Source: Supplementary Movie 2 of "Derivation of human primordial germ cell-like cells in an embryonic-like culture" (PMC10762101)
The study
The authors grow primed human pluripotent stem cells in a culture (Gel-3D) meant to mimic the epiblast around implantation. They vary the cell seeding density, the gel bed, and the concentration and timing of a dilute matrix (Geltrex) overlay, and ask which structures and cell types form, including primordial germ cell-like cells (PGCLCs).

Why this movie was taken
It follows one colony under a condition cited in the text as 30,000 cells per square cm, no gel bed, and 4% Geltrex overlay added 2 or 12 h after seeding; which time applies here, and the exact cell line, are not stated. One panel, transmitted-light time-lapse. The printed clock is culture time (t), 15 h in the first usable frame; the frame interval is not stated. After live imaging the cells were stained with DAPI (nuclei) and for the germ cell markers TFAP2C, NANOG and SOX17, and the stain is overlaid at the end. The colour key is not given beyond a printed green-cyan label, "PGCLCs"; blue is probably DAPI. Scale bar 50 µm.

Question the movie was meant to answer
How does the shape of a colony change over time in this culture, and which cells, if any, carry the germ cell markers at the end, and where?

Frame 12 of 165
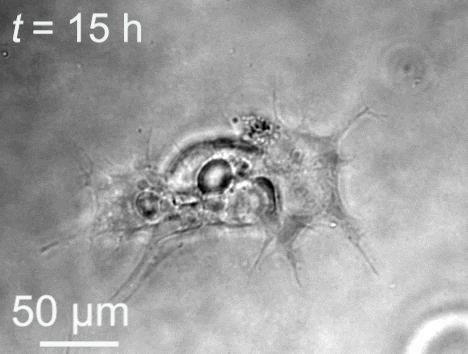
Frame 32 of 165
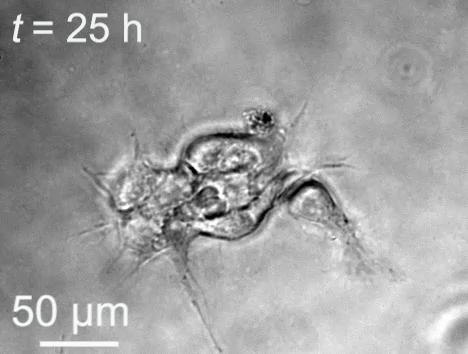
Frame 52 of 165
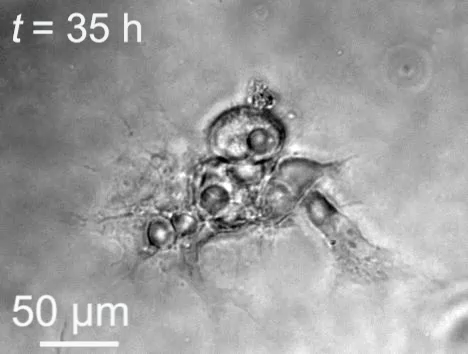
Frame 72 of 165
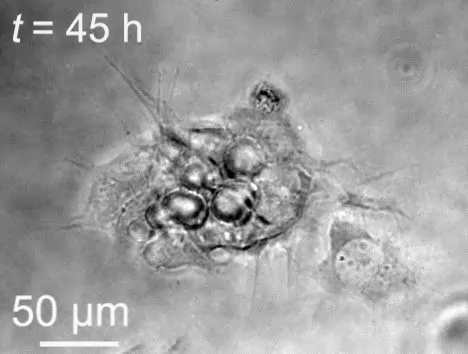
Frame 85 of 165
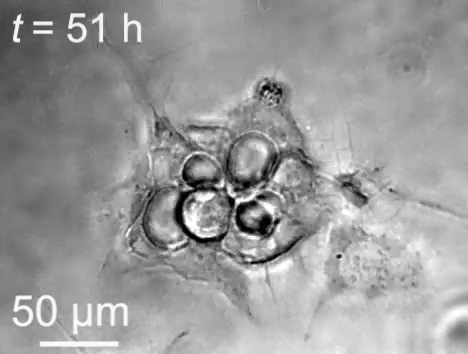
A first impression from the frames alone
A smooth sphere persists through a cell division, as an apicosome might. Seen: a single smooth sphere lies within the outline of the upper cell when it rounds at 35 h. By 36 h two cells lie side by side, one holding a sphere and the other a swelling one. Similar spheres later enlarge and appear to merge. Known: human pluripotent cells can form an apicosome, an intracellular compartment lined by apical membrane that can pass through division to a daughter and later help build a shared lumen. Inference: the smooth compartments here could start as apicosomes and then keep inflating separately instead of joining in one lumen. The notes consider vacuoles and small lumens but not this intermediate, which would make the two explanations stages of one process. Ordinary vacuoles would look the same.

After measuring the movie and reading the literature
Fluid compartment carried through division soon fades
In one dividing human stem cell, a round fluid-like compartment went with one daughter but faded within about three hours, and the larger one seen in the sister appeared just as a compartment lying underneath disappeared, so the movie does not show a lasting inherited lumen organelle.

The decisive tests, an apical marker at 30-40 h, depth imaging and faster frames, cannot be run on this movie. What follows rests on one division in one colony.

The question is whether a smooth compartment is kept through division and becomes a later lumen, as an apicosome would.

The division and its sphere are real. At about 35 h the upper cell rounds (frame 52); half an hour later it is two cells. A sharp sphere lies within the rounded outline (edge score 53.9; maximum 19.3 in flat cytoplasm), then within the right daughter, and moves with it. One focal plane cannot prove that it is inside.

What follows does not fit the proposal. In the right daughter the sphere gets smaller by hand-drawn outline, from 13 to 7 px radius by frame 57, and is not seen from frame 58. Weak edge scores remain there (15.8-21.4), so a faint or out-of-focus remnant is possible. I did not see it enlarge or open into a shared lumen. Nor did the mother carry one defining compartment: two spheres lay side by side in frames 37-47, and three rings at frame 50.

The sister's "swelling" sphere may have a simpler source. A larger sphere lies at the mother's lower border in frames 50-54. At frame 55 it is gone and a sphere is in the left daughter, 24 px away; in the frame between, a small ring there is joined to the lower sphere's edge by a dark line. I infer that this compartment moved. By hand the two are alike in size, about 16 px; automatic radii (12 px before, 15.5 px after) do not confirm it, and separate collapse and new swelling remain possible. In one earlier case a sphere in the upper cell's outline straddles its edge at frame 17, is outside at 18, and dwindles by 23-24.

Of three other rounding events looked at, none shows a clear inherited sphere and one is ambiguous. Supplementary Movie 1, coarsely sampled, shows lumens among several cells and no sphere in a rounding cell.

The paper reports EZRIN-lined lumens in irregular structures on day 3, shown as many nuclei around one lumen. I found no mention of this event. Apicosomes in human pluripotent cells are published, but that paper could not be opened. The nearest paper I opened shows one-daughter inheritance of an apical lumen in hepatocytes.

Conclusion: in 1 of 1 divisions a compartment goes with one daughter and fades. Its nature is untested, and the apicosome reading is unsupported, not refuted (about 12%).

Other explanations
1. Ordinary vacuole (macropinosome or swollen endosome) inherited by one daughter and then cleared, with C a new swelling: about 25%. For: round, several per cell, quick changes. Against: large compartments at the end lie among nuclei (frame 165), more like lumens. No vacuole marker exists here.

2. Apicosome inherited by one daughter (first reader): about 12%. For: known in human pluripotent cells (established knowledge; paper not openable); the ring goes to 1 of 2 daughters; EZRIN-lined lumens exist on day 3. Against: the ring fades and is not seen to open into a shared lumen; the mother held two or three spheres; the sister's sphere coincides with loss of B. Not refuted, because no apical marker was imaged at 30-40 h.

3. Sphere above or below the dividing cell: about 12%. For: one plane; spheres straddle outlines at frames 17-18 and 50-51. Against: it moves with the daughter.

4. Imaging artefact: about 1%; edge score far above the flat-cytoplasm null.

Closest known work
Nearest opened: PMC3866089 (passages). Hepatocytes and HepG2 cells pass the apical lumen to one daughter in over 75% of divisions (n = 64 cells for HepG2); the other can make a new one at the site of cytokinesis. Same: one daughter takes a compartment. Differs: apical reporter, hepatic cells. Left as new: only one unmarked instance in a human stem cell colony, followed by fading.

PMC5716285 (Taniguchi 2017, apicosome in human pluripotent cells): not openable; title seen in a reference list. Nearest by subject from established knowledge: marker-defined, inherited, leads to a shared lumen.

PMC5716292 and PMC4682207: not openable.

PMC4329815 (abstract only): enlarged macropinosome vacuoles; fits the vacuole rival.

PMC11234337 (passages): hPSC lumens in hydrogels; no inheritance passage seen.

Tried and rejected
Automatic circle fits were not trusted for radius because they often lock on the bright core; they do not independently confirm that B and C are of equal size. High scores at C's place before division (24.5, 32.9) show that cell edges can score as rings inside the colony, so a score alone does not prove a sphere there; presence was judged by eye as well. Repeats sought: frame 57, a cell rounds with a sphere at its edge (ambiguous); frame 85, a rounded cell among spheres, none seen inside; frames 116-118, the detached cell divides with no sphere. A null from the crowded interior was not run. Literature searches did not return the apicosome paper itself.

